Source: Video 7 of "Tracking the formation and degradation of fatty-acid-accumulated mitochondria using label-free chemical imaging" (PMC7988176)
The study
The authors use coherent anti-Stokes Raman scattering (CARS) and multiphoton autofluorescence to look at the lipid content and metabolism of organelles in living MIAPaCa-2 cancer cells at 24 °C and at 37 °C.

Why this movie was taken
The file has no caption of its own. It is probably one segment of a series following a live MIAPaCa-2 cell first held at 24 °C and then rewarmed to 37 °C on the microscope stage; which segment, and so the temperature during it, is unsure. Single grayscale panel, apparently CARS without denoising. No dye is used: brightness reports the CARS signal near the lipid CH2 vibration (C–H region), so lipid-rich material is brighter, and no label identifies any organelle. 100 frames; the paper's typical frame time is 2.2 s (about 220 s if it applies here). No clock or scale bar; pixel size not given.

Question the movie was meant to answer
How do lipid-rich structures in the cell behave over time in position, shape and brightness when the temperature is changed?

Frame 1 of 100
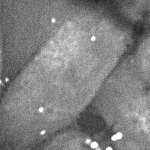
These are living MIAPaCa-2 pancreatic cancer cells, seen through the C–H vibrations of their own molecules. One elongated cell fills the centre, pressed between neighbours, with narrow, lipid-poor gaps of medium marking the borders and widening where cells meet. The compact, intensely bright bodies are probably lipid droplets, whose cores of triglyceride and cholesteryl ester pack CH2 groups far more densely than any membrane. The central cell has only a few, scattered singly, while larger ones cluster near the cell junction below it. They look clipped at maximum brightness, so modest changes in their lipid content could go unseen. The cytoplasm along one flank of the central cell is brighter and granular, as is a patch in the neighbour across the gap. Both are probably crowded with mitochondria and ER, though nothing here separates the two. The smoother, dimmer interior may include the nucleus, but its outline is unclear.

In other cells, droplets and mitochondria are carried along microtubules by kinesin and dynein, and cooling slows these ATP-driven motors and stiffens membranes; rewarming should restore movement. The cells look intact and spread, without obvious blebbing. A single frame cannot show whether transport is running, nor which temperature applies, so these positions serve as the baseline.

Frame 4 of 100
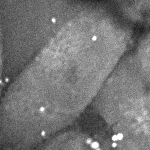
Organelle transport is running in at least part of this field. Near the cell junction, a large body cut by the field edge stretches, and within about two frame steps a smaller probable lipid droplet stands clear of it, more than its own diameter closer to the touching pair, and then nearly stops. Only a faint trace stays at the edge. Two touching droplets probably separated while the larger left the field, although a single droplet slipping partly out of focus as it moved could look similar. The run and pause, while the droplets beside it barely shift, fits a motor briefly pulling along a microtubule; passive flow is possible. If frames are 2.2 s apart, the whole interval is only about 7 s. The touching pair now shows as two round bodies, so they were probably adjacent and never fused.

The central cell's isolated droplets only nudge slightly, which could be jostling. Its granular flank cytoplasm dims together with the neighbour across the flank and the lower half of the cell, in a straight band that ignores cell borders, while the opposite side keeps its signal. Uneven signal explains this, so it shows neither organelle movement nor lipid loss. The opposite neighbour's granular patch rearranges. Motility alone does not identify the temperature, since motors slow at 24 °C but do not stop.

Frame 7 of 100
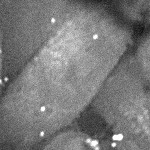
Individual droplets are moving in short, uncoordinated steps. The central cell's upper droplet shifts about a third of its diameter toward the nearby cell end, nearly all in one frame step, then holds. The droplet just beyond the cell's flank barely moves and the lowest isolated one drifts the opposite way, so drift of the whole field cannot explain this. Brief motor pulls or jostling by the active cytoskeleton could; steps this small do not separate them.

In the junction cluster, the largest droplet abruptly looks smaller and lobed while a neighbour emerges beside it. Lipolysis would not shrink a droplet within seconds, so the cluster probably turned or moved in depth. The touching pair closes into one capsule-like outline, but clipping hides any boundary and fusion is not shown.

The granular flank cytoplasm brightens again, and the neighbour across the flank and the lower half of the cell rise with it. A shared rise across two cells confirms that the earlier dimming was in the signal, with no bearing on organelle movement or lipid content. Temperature remains undetermined.

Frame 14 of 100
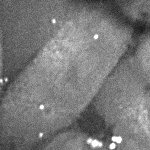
Droplets and granular cytoplasm keep rearranging locally, with no sign that transport is stalling or accelerating. The central cell's two lower droplets step apart at different moments, the lowest moving first and the other shifting less than its diameter toward the upper cell half, and then each roughly holds. Independent step-and-hold motion fits intermittent motor pulls or cytoskeletal jostling better than drift of the whole cell.

At the junction, the capsule-like pair tilts and shows two lobes again, so the droplets were most likely touching and had not fused. Their small companion steps back toward the field edge by nearly its own diameter, and in the next frame step looks much larger. Lipid synthesis is far too slow for that. A faint signal at the edge just beforehand suggests that the larger body came back into the field and joined it, although a rise into focus could look the same. In the adjacent cluster, a small droplet swings from below the largest to beside it.

The neighbour's granular patch reshapes from a compact bright spot into a more elongated, loop-like texture, probably mitochondria or ER moving through the focal plane. Temperature remains undetermined.

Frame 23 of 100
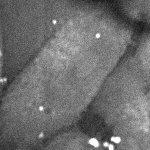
Droplet transport continues at the junction, where a small probable lipid droplet leaves its larger partner and travels about its own diameter toward the companion below the touching pair. The run takes about two frame steps and then stops, again fitting a brief motor pull, although release of a tethered droplet or passive flow could look similar. The companion had already slipped partly beyond the field edge, where it stayed for about two frames, and returned just as the small droplet came free, so the two are not moving as one group.

The droplets left behind close into one compact, elongated outline just after the departure. They may have pressed together or overlapped in depth; fusion cannot be judged at clipped brightness.

In the central cell, the upper droplet holds, then steps about half its diameter toward the nearby cell end. The lowest droplet dims abruptly and stays dim while its surroundings and the other droplets do not, so it probably slipped partly out of focus; lipolysis is far too slow. The flank's flickering granularity shows no clear trend.

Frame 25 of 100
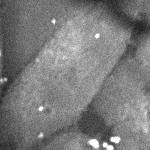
Most droplets are in a pause: over roughly two frame steps the central cell's two bright ones shift only a small fraction of their diameter, mostly along with other droplets, so this looks like slight cell or stage movement more than separate motor pulls. The small droplet that ran at the junction stays beside its companion, consistent with a finished run. The companion's outline turns from upright to sideways in one step, then holds, probably because it is an unresolved pair that pivoted or because part of it changed depth.

The lowest droplet remains dim, which fits its staying partly out of focus. The granular flank again rearranges, with mitochondria or ER as likely sources. The overall brightening also reaches the lipid-poor gap, so it probably reflects signal or focus and gives no evidence of lipid gain. This brief pause does not indicate cooling.

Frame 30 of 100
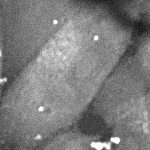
Droplets at the junction are gathering into closer contact. The largest droplet's group swings from tilted to nearly level and spreads sideways, and by the second-to-last frame its gap with the small droplet and its companion has closed, making one lobed chain. The nearby touching pair barely moves, so the whole cluster is not drifting together. Motor pulls, cytoskeletal crowding or motion in depth could each close the gap. The lobes suggest docking or overlap, and fusion cannot be judged at clipped brightness.

The central cell's upper droplet steps about half its diameter away from the nearby cell end, mostly in one frame step, and holds, opposite to its earlier steps. Such reversals fit competing kinesin and dynein or random jostling better than steady one-way transport. The bright lower droplet stays put. The dim lowest one shifts by about half its diameter and briefly sharpens, supporting defocus over lipid loss. The granular regions only flicker, and the temperature remains undetermined.

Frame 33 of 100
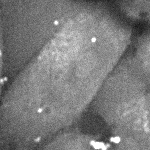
The central cell's upper droplet continues inward, so its last step now looks like the start of a short run. It moves about two-thirds of its diameter away from the nearby cell end, mostly over the first two frame steps, then holds. The droplet just beyond the flank shifts slightly the opposite way sideways, so drift of the whole field cannot explain this. A dynein or kinesin pull is plausible, though the motor and track are unseen.

The bright lower droplet shifts only about a third of its diameter and keeps beside it a small, round, lipid-poor spot. That spot could be a water-filled endosome or macropinosome, or a CARS interference effect near the droplet.

At the junction, the droplet chain tilts mainly in one frame step and stays connected, which favours contact over chance overlap but does not show fusion. The neighbour's bright streak becomes kinked and beaded, perhaps moving mitochondria. Transport persists; temperature remains undetermined.

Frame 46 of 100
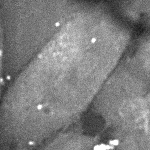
Droplets keep moving independently, with no sign of transport shutting down. In the cell across the granular flank, two touching droplets hold together at first. One then moves about a diameter toward the cell border, slowing as it goes, while its partner stays put. They were therefore only in contact, and the move probably reflects a motor pull or release of a tether.

At the junction, a small droplet leaves the chain and crosses to the touching pair, opening a gap behind it for about one frame before the chain closes up again. Droplets are thus exchanged between groups, which needs contact but no fusion.

The central cell's lower bright droplet creeps about two-thirds of its diameter toward the upper half, while the lipid-poor spot beside it stays in place. This weakens my earlier idea of an interference effect around the droplet and favours a separate watery compartment, perhaps an endosome. The lowest droplet travels more than its diameter outward and regains brightness, further support for defocus over lipid loss. The upper droplet runs inward by another third of its diameter, then creeps back to about where the interval began. The lipid-poor gap becomes rounder, probably as cell edges shift or focus changes. Temperature remains undetermined.

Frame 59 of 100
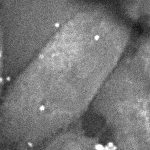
The touching pair at the junction comes apart midway through the interval. Within about three frame steps its smaller member swings down into the droplet chain, and the other is left as a single round droplet, which later rides over the chain. Droplets that had stayed in contact since the start therefore never merged. The pair's clipped outline had also shrunk by more than a third since the start while isolated droplets kept their size; sinking out of focus explains that better than lipolysis within about 100 s. Part of the cluster is now at the field edge.

The central cell's upper droplet reverses its inward run, moving nearly a diameter back toward the nearby cell end in steps spread across the interval. This back-and-forth fits opposing motor pulls or cytoskeletal jostling, and the nearly still droplet just across the flank argues against whole-field drift.

The lower bright droplet creeps about half its diameter toward the cell interior. The lipid-poor spot beside it keeps its place and only begins to fade late, while a second dark spot is now visible on the droplet's interior side. Two spots that do not follow the droplet favour separate watery compartments over interference. The lowest droplet continues outward, mostly by the middle of the interval, dims, recovers and turns its elongated outline, so it may be an unresolved pair. Nothing suggests that transport is stopping or speeding up.

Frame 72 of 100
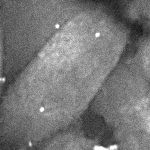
Droplets keep making short, reversible moves. In the cell across the granular flank, the droplet that had travelled toward the border returns to its partner, covering most of the distance in the first two frame steps, then stays beside it to the end. Contact, separation and renewed contact with two lobes still visible argue against fusion; opposing motor pulls or recoil of an elastic tether could bring it back. The central cell's upper droplet mostly pauses, then steps about a third of its diameter toward the nearby cell end, almost all at the end of the interval.

The lower bright droplet shifts by no more than about a quarter of its diameter. The lipid-poor spot first seen beside it fades out early in the interval, while the one on its interior side deepens and then keeps both its place and its contrast to the end. A spot that stays fixed as the droplet moves fits a separate watery compartment, and the exchange could be one vesicle leaving focus as another enters. Interference is less likely but not excluded. The lowest droplet's elongated outline turns upright, fitting an unresolved pair.

Lipid-poor gaps widen at two of the central cell's borders, so cell edges may be retracting slightly or focus has shifted. The junction cluster is cut by the field edge, so its contacts cannot be judged.

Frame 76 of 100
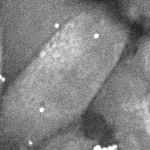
The cytoplasm along the central cell's flank is reorganising into coarser structures. Over four frame steps, a diffuse bright patch at the cell border gathers again into a compact, round body, a second broad body persists deeper in the flank, and small lipid-poor spots appear between grains beside the border. Mitochondria seen end-on or clustered, lysosomes or small lipid-rich bodies could give such grains, and endosomes the dark spots. Because the lowest droplet also turns rounder and a similar border body was seen before this interval, a slight focus shift may contribute, so new lipid or mitochondrial swelling is not shown.

The upper droplet reverses again, stepping about a third of its diameter inward, mostly in the first two steps. The lower bright droplet nearly rests, and the lipid-poor spot on its interior side persists unchanged at its fixed place, consistent with a watery compartment.

Across the flank, the two touching droplets pivot, mainly in the last steps, without separating. The junction cluster regains distinct lobes, again arguing against complete merging.

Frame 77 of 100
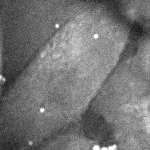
The organelles are almost stationary over this single frame step. The central cell's two bright droplets and the one just across the flank shift only a small fraction of their diameter, so no new transport run is evident. The leftmost junction droplet nudges slightly toward the field edge while the cluster keeps its lobes, and the two droplets across the flank stay in contact.

The signal falls together in the neighbouring cell across the flank, the adjoining half of the central cell and the droplets there, while the opposite neighbour's granular patch holds its brightness. The loss forms a straight band that takes no account of cell borders, and lipid could not be lost across two cells within one frame, so uneven excitation during the scan is the likeliest cause. The lowest droplet dims with this band, so its drop here carries no information about lipid or depth.

The coarse flank bodies and the lipid-poor spot beside the lower droplet keep their places with softer contrast, as expected from the lower signal. The temperature remains undetermined.

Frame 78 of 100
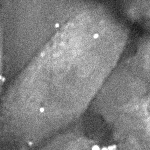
The organelles stay in their pause: the central cell's two bright droplets and the one just beyond the flank move only a small fraction of their diameter, with no new transport run. The pair across the flank remains in contact, and the junction cluster keeps its lobes.

The signal that fell in the neighbour across the flank and the adjoining half of the central cell recovers within one frame step, while the opposite neighbour and its granular patch become only slightly dimmer. Neither lipid synthesis nor breakdown could swing this fast across several cells, and the change again follows a straight band, which strengthens the case for uneven excitation. The lowest droplet brightens along with its surroundings, so its brightness is a poor guide to lipid content.

The flank's two coarse bodies persist, so they are real structures, perhaps clustered mitochondria or lysosomes. The lipid-poor spot on the lower droplet's interior side regains its full contrast in the same place, which fits a persistent watery compartment.

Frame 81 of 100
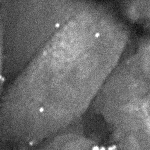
Short, independent organelle moves resume after the pause. The compact body at the central cell's flank slides about half its diameter toward the upper half, mostly over the first two frame steps, while the droplet just across the border stays nearly still. The upper droplet steps about a quarter of its diameter toward the nearby cell end, mainly in the first step. Both go roughly the same way while the lower bright droplet hardly moves, so either separate motor pulls or a slight local shift of the cytoplasm could explain this.

At the junction, the middle droplet leaves the lobed pair on one side and closes on the largest droplet. This separation weighs against fusion within that stretch of the chain, although the field edge cuts the cluster.

The lipid-poor spot beside the lower droplet keeps its place, softening only in the last step. In that step both neighbours, the central cell and the gap between them all darken together and the granular texture softens, so the signal fell and lipid loss is not implied. Temperature remains undetermined.

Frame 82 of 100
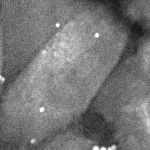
One organelle moves while the rest pause: the lowest droplet, or unresolved pair, steps more than half its diameter inward from the central cell's lower border in a single frame. The central cell's two bright droplets, the one just across the flank and the touching pair there barely shift, so drift of the whole field cannot explain it. A brief motor pull or a local cytoskeletal tug is plausible. It reverses this droplet's earlier outward travel, which fits back-and-forth movement better than export to the edge.

The flank's compact body creeps slightly further the same way as before, and the middle junction droplet edges back toward the lobed pair, so that separation was not lasting.

The neighbour across the flank and the adjoining half of the central cell brighten together while the opposite neighbour barely changes. This repeats the earlier one-sided flicker, pointing to uneven signal; it is no evidence of lipid gain. Temperature remains undetermined.

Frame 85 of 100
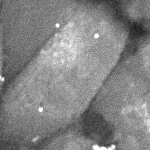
The lipid-rich cytoplasm at the central cell's flank keeps reorganising while its two bright droplets stay nearly paused, each shifting no more than about a quarter of its diameter. The compact body at the border loses its bright core in the first frame step and then spreads into a diffuse patch. Deeper grains become more distinct, so organelles such as mitochondria or lysosomes may be dispersing or changing depth; lipid breakdown is far too slow.

The lowest droplet holds, then in the last step dims and stretches inward along the cell's lower border, its leading end moving about half a diameter while its rear stays nearly in place. That fits an unresolved pair being drawn apart, although motion smeared by the scan is possible.

At the junction, the middle droplet closes on the largest and the two look continuous again; contact or overlap suffices. The opposite neighbour's streak becomes a broader, beaded patch, fitting mitochondrial movement, though the signal rises around it too. The lipid-poor spot on the interior side of the lower bright droplet persists where it was.

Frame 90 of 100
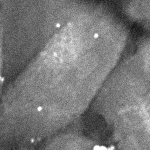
The lowest droplet of the central cell resolves into two bodies. Its outline keeps stretching along the cell's lower border for one frame step, then opens into two spots with a clear gap. The gap holds for another step and narrows over the last two, as the fainter partner moves back toward the brighter one and dims. This supports the unresolved pair suspected earlier and makes scan smear unlikely. Two touching droplets pulled apart by a motor or cytoskeletal tug and drawn back would explain it. Droplet fission is possible, but nothing here requires it, and the partner's dimming more likely reflects depth than lipid loss.

The two bright droplets barely move, the lower one creeping about a third of its diameter, so this is local motion. The lipid-poor spot on its interior side, steady until now, fades during the interval, as a compartment leaving focus would. In the granular flank, one deep grain becomes compact and brighter over the last three frames, with small dark spots around it; lysosomes, mitochondria or a small droplet coming into focus could do this. Temperature remains undetermined.

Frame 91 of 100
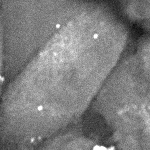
The organelles are mostly paused over this single frame step. The central cell's two bright droplets and the one just across the flank each shift only a small fraction of their diameter, with no new transport run. The lowest two droplets remain separate: the fainter partner brightens again and edges slightly away, so the approach I described in the last interval does not continue into renewed contact. Its quick recovery fits a change in depth or signal better than lipid loss.

The neighbour across the flank and the adjoining side and lower half of the central cell brighten together, while the opposite neighbour shows no matching rise. This repeats the one-sided flicker attributed to uneven excitation, since lipid could not build up this fast. In the flank, the deep compact grain stays in place, supporting a real organelle, but the dark spots around it lose contrast, so they remain unidentified. The neighbour's streak looks more beaded, perhaps from mitochondria shifting in depth. A pause this short does not reveal the temperature.

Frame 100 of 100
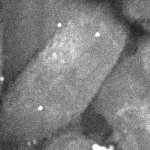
The lowest two droplets travel together, moving roughly a diameter outward along the central cell's lower border. They start after a short hold and go in several steps with a brief backward one, still edging outward at the end. They stay resolved but slightly closer, so they probably share a track, a tether or a patch of moving cytoplasm. Both end dim as their surroundings darken slightly, and they may also have sunk from focus, so lipid loss is not shown. The upper droplet steps about a third of its diameter toward the nearby cell end late in the interval, whereas the one across the flank shifts early and the lower bright droplet stays put, which argues against whole-field drift.

Of the touching pair across the flank, only one body remains within a few frame steps; its partner probably crossed the field edge or moved in depth, and fusion is not shown. In the flank, a border grain sharpens and then fades, while the deeper grain persists and lengthens, perhaps a mitochondrion or lysosomes turning.

The movie ends with intermittent, reversible organelle motion still running and no clear speeding or slowing, so it does not reveal the temperature.

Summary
Living MIAPaCa-2 cells store neutral lipid in droplets, and the brightest bodies here are probably those. In COS1 cells, kinesin-1 and dynein move lipid droplets (PMC4976208), and opposing motors alone can give runs, pauses and reversals (PMC10662051). Here individual bodies step, pause and reverse independently for about 220 s, if frames are 2.2 s apart. A small junction droplet separates from a larger body by about 7 s, and another leaves its partner by about 50 s. The central cell's upper droplet steps toward the nearby cell end, reverses inward (about 55–80 s), then returns and ends about one diameter beyond its start. The lower bright droplet wanders but finishes near where it began. The droplet just across the flank creeps about 1.5 diameters. The lowest body moves about 3.5 diameters outward by about 115 s, holds until about 180 s, steps back inward, resolves into two (about 190 s) and moves outward again as a pair. The junction cluster regroups repeatedly: its touching pair comes apart at about 110–115 s, and the cluster shifts toward the field edge. The flank's granular cytoplasm, perhaps mitochondria and ER, keeps rearranging, with coarse grains late. The cells stay spread and intact.

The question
Only partly. Lipid-rich bodies move intermittently, reversibly and unequally: compare the lowest body with the lower bright droplet in frames 1, 53 and 100. Isolated bright droplets stay compact, while grouped ones change outline through contact, separation, turning or depth (frames 23, 52, 81, 90). Fusion is never shown. Brightness reveals no lipid gain or loss, because droplets are clipped and whole sides of the field flicker in straight bands that ignore cell borders (frames 4, 77, 82), as uneven excitation would cause. The effect of temperature is not answered: the temperature is unknown and no change is marked. The upper and lowest bodies cover less ground over ten frames in the second half, but single steps of the upper one are no smaller and the lowest runs again at the end, so this is no consistent slowing. Supplementary Videos 6 and 8 appear to show the same cell; a few isolated droplets move farther in Video 6 and no farther in Video 8, but without a known temperature for each and more droplets this is no test.

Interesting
First, the lowest body separates into two, which partly approach and then move together (frames 85–100). They may share a tether, track or patch of flowing cytoplasm. The separation is fairly certain; its cause is not. Volumetric CARS with perilipin and microtubule labels, with and without nocodazole, would test this.

Second, neighbouring droplets differ in mobility: the lowest travels several diameters while the lower bright one returns near its start (frames 1, 53, 100). The latter may be tethered to ER or mitochondria. The difference is clear here, but rests on few droplets. Tracking many droplets alongside contact-site probes would test tethering.

Third, a lipid-poor spot lies beside the lower bright droplet at a fixed place for about 130 s, then fades as a second, on the droplet's interior side, deepens and persists until about 185 s (frames 25, 58, 70). Because the spots do not follow the droplet, separate watery compartments such as macropinosomes or endosomes are more likely than CARS interference; MIA PaCa-2 cells show intense macropinocytosis (PMC5295440). Confidence in their persistence is good, in their identity low. Labelled dextran uptake, the inhibitor EIPA and off-resonance imaging would test this.

